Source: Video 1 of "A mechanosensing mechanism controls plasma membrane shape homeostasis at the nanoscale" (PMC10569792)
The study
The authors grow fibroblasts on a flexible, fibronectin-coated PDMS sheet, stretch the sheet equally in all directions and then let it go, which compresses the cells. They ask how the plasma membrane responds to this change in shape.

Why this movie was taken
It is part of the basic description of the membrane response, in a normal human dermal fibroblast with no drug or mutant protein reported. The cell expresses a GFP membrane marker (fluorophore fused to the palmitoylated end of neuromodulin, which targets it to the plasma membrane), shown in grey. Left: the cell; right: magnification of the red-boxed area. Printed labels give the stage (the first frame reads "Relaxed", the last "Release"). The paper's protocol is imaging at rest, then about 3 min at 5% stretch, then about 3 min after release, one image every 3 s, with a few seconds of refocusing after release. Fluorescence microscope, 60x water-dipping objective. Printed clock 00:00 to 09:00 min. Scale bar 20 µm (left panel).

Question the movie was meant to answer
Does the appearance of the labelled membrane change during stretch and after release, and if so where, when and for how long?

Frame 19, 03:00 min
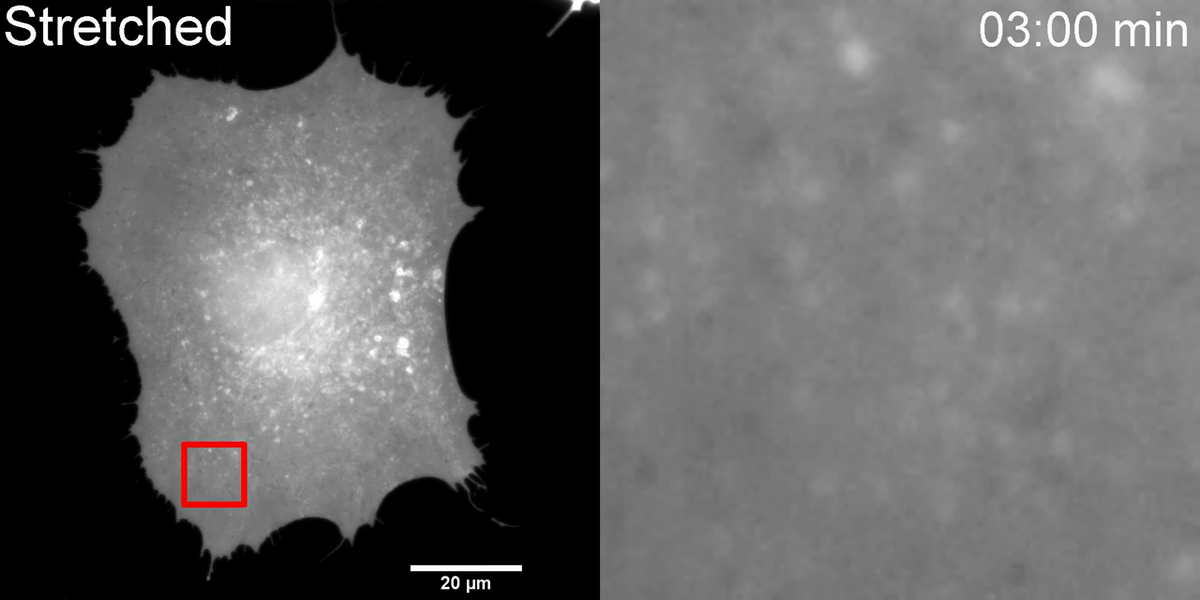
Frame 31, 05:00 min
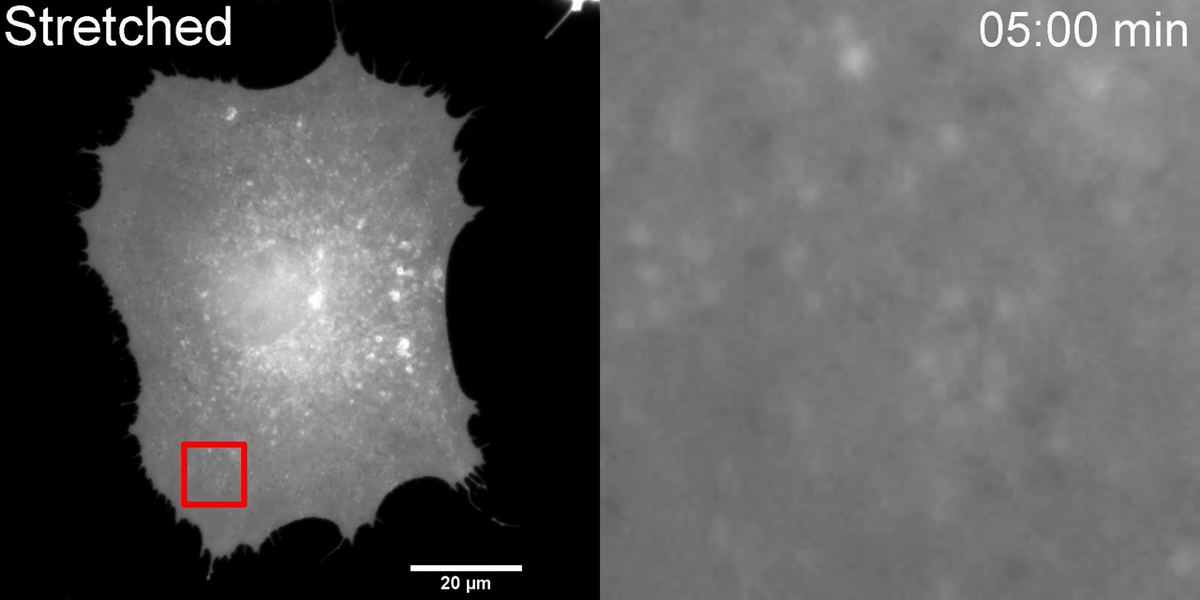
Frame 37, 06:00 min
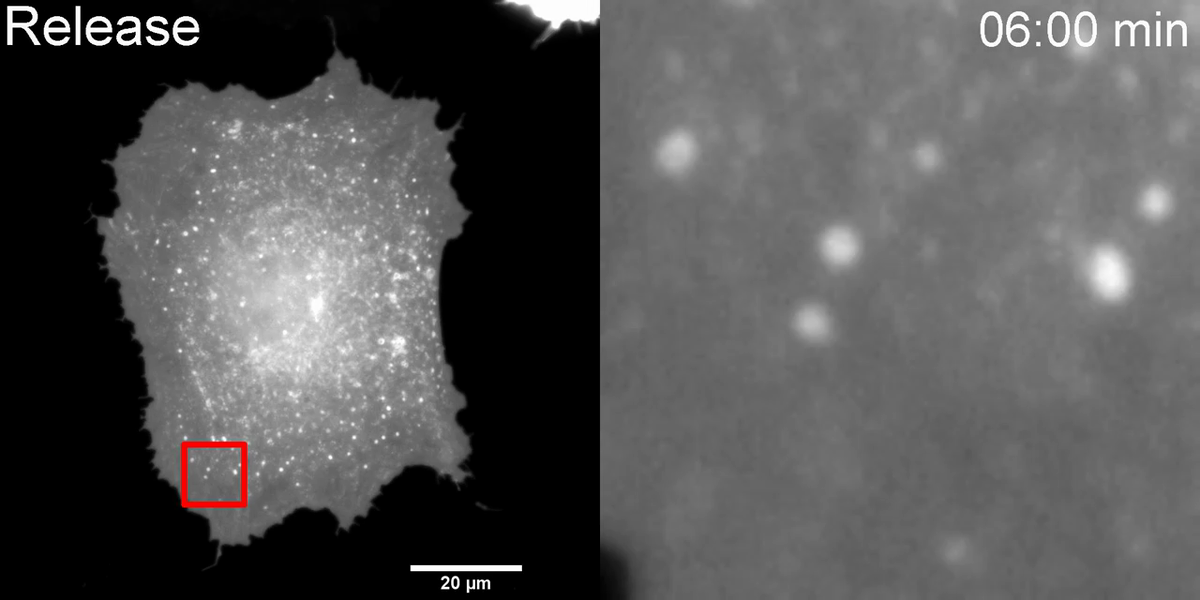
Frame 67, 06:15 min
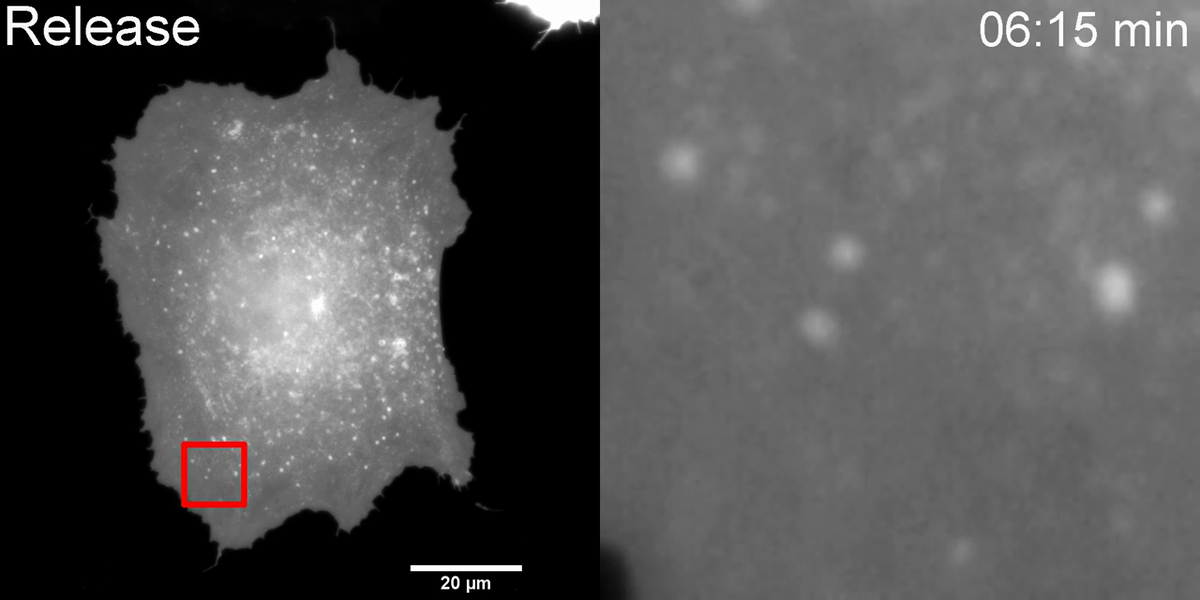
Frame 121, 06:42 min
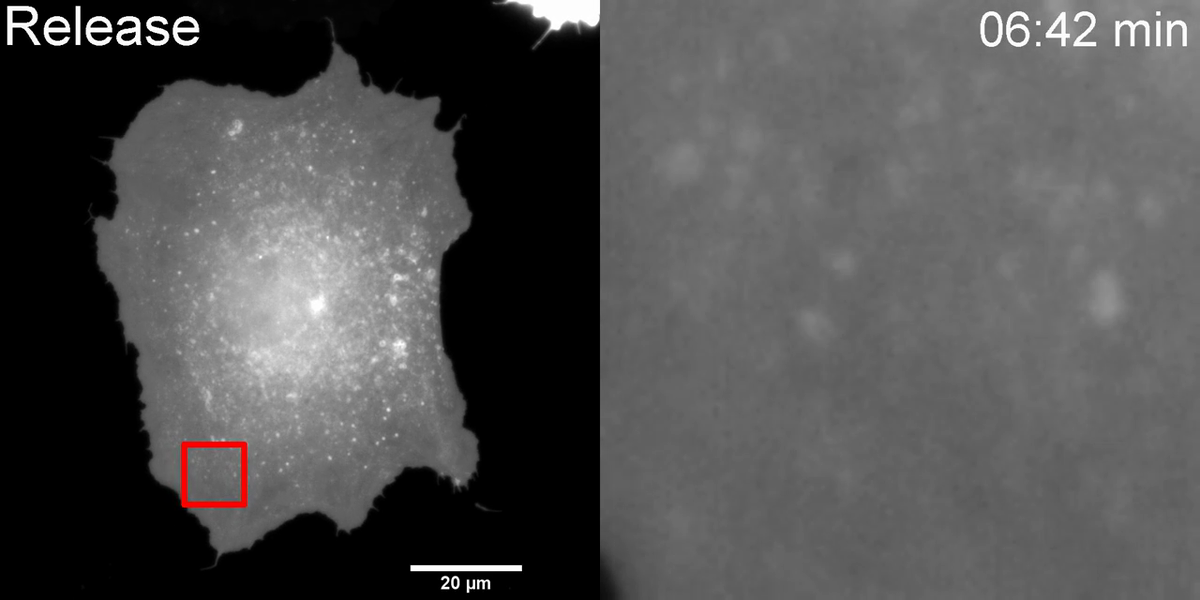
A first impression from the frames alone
Edge exclusion of release-induced spots is not uniform: spots reach the concave edge but avoid the spreading margins. The notes report that spots are sparse in the outermost 5 µm or so. In the close-ups at 06:00-06:15, however, a row of small spots runs parallel to the concave edge and only about 1-2 µm inside it, while the lower and lower-right margins keep a much wider band that is nearly clear. The two edge types behave differently after release: the concave edge barely moves, while the others spread again. Inference: distance from the edge is not what excludes the folds. The local state of the edge may be, such as a protrusive branched-actin lamella with dense membrane attachment versus a tensed arc with few adhesions. The row could also mark gaps between actin cables parallel to the edge.

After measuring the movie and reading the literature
Membrane folds crowd near one cell edge
When one stretched fibroblast was released, small membrane folds crowded near one inward-curving side of the cell and were sparser beside the rest of its outline, but neither the shape nor the movement of the edge explained where they formed in this cell or in three others.

A flattened fibroblast that is stretched and released must store excess membrane; here it does so as bright spots that fade within about a minute or two. The first reader saw spots close to the smooth concave right edge but not at the spreading margins, and proposed that the state of the edge decides.

The test that would settle the cause cannot be run: actin, adhesions and thickness are not imaged in this cell. The one stand-in, vesicle texture further inside, does not predict spot density around the outline (rho 0.11, p=0.51).

What is seen, in one cell, is this. Ten clear spots lie 1-2.5 µm inside the right edge, and eight of them are absent under stretch, so most are made by release. Five of the ten keep over half their contrast two minutes later, when interior folds keep about 9%, so vesicles are mixed in. Of 36 near-edge spots absent under stretch, 18 lie in the right flank, one small part of the outline; a scan test that allows for choosing that place afterwards gives p=0.0015. The left and lower-left margins have none. Other margins are less clean: with the strictest definition, which also requires fading, the spreading upper-left margin (5.4 per 100 µm2) nearly equals the right arc (6.4), and with a loose threshold the bottom-right arc reaches 6.5.

The proposed rule is not supported. Four of four other long concave arcs in this cell are sparse, 1.5-4.4 against 18. Concave edges are not richer than the rest (p=0.87), nor slow edges than fast ones (p=0.26), and none of three other high-resolution movies shows either effect. These tests are weak: few spots, and the other cells are drug-treated mouse fibroblasts. Some signs favour the reader: the 0.8-2 µm band (6.3 slow, 1.1 fast), advance against density (p=0.08), and beads on a concave rim in Video 3, which is too small to count.

I infer that folds form where the local cortex yields and that this flank is such a place. That principle is published: reservoirs appear where actin fibres and adhesions are absent, and concave edges are known to come in actin-rich and spectrin-rich forms. The source paper's figures that I opened plot fold dynamics, area and number, not position by edge type. What remains new is one uneven outline in one cell. Many arcs per undrugged cell, with a cortex label, would be needed to say more.

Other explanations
1) Protruding margins exclude folds and static concave arcs admit them (first reader). For: left and lower-left sectors hold 0 new spots in 187 µm2; in the 0.8-2 µm band slow edges 6.3 vs fast 1.1; beads on an arc in Video 3. Against: 0 of 4 cells significant, 4 of 4 other arcs in this cell sparse, upper-left spreading margin carries folds. The tests are weak with 36 spots, and the other cells are drug-treated and hardly respread in two of three. About 12%.
2) Pre-existing vesicles or focus. For: 2 of 10 present under stretch; 5 of 10 persist. Against: 8 of 10 absent under stretch; a late release image is no sharper than the stretched one (2.76 vs 2.77). Part of the row; 15% as the whole.
3) Gaps between actin cables parallel to the arc. Untestable here. 25%, overlaps the best explanation.
4) Dense ezrin attachment protects protruding margins. Video 3 only (1 cell): ezrin/membrane 1.20 beside non-concave and 1.63 beside concave edges at 0.8-3 µm, opposite to the idea but confounded by thickness. 5%.
5) Clear band is membrane added after release. Against: release outline within about 0.3 µm of the warped stretched outline in most sectors (top 0.8); advance about 0.4-1.0 µm in 30 s. The 5-10 s refocusing gap is unseen. 5%.

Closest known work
Nearest: PMC4490354 (opened in passages), Kosmalska 2015. Same: stretch-release reservoirs appear in spaces devoid of actin fibres and focal adhesions; slow de-stretch puts membrane at the edge instead. Differs: no comparison of edge types in the passages read. PMC7547731 (opened in passages): spectrin is excluded from actin-rich protruding edges and enriched at retracting concave curvatures; actin-rich curvatures also exist. Differs: release folds not mapped by edge type. PMC10569792 (source, opened). PMC6925243, PMC5640515, PMC11509677: abstracts only. Left as new: only that one flank of one cell is denser in near-edge folds than the rest of its outline.

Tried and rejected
Unmasked filter: false maxima on the edge, replaced. First trace script returned nothing, replaced. Release-minus-stretch texture correlated with curvature (-0.43), advance (-0.41) and centrality (-0.50), which favours the reader, but it also tracked outline mismatch (0.66), so it was not used; spot counts gave no correlation (p 0.08-0.51; advance closest, rho -0.24, p=0.08). Counting all detections in other movies was replaced by spots absent under stretch. Relaxed frames register poorly (r 0.42) and are little used. Row persistence may be inflated by neighbouring vesicles. Counts at 0.8-3 µm in Videos 2 and 3 are edge residue.

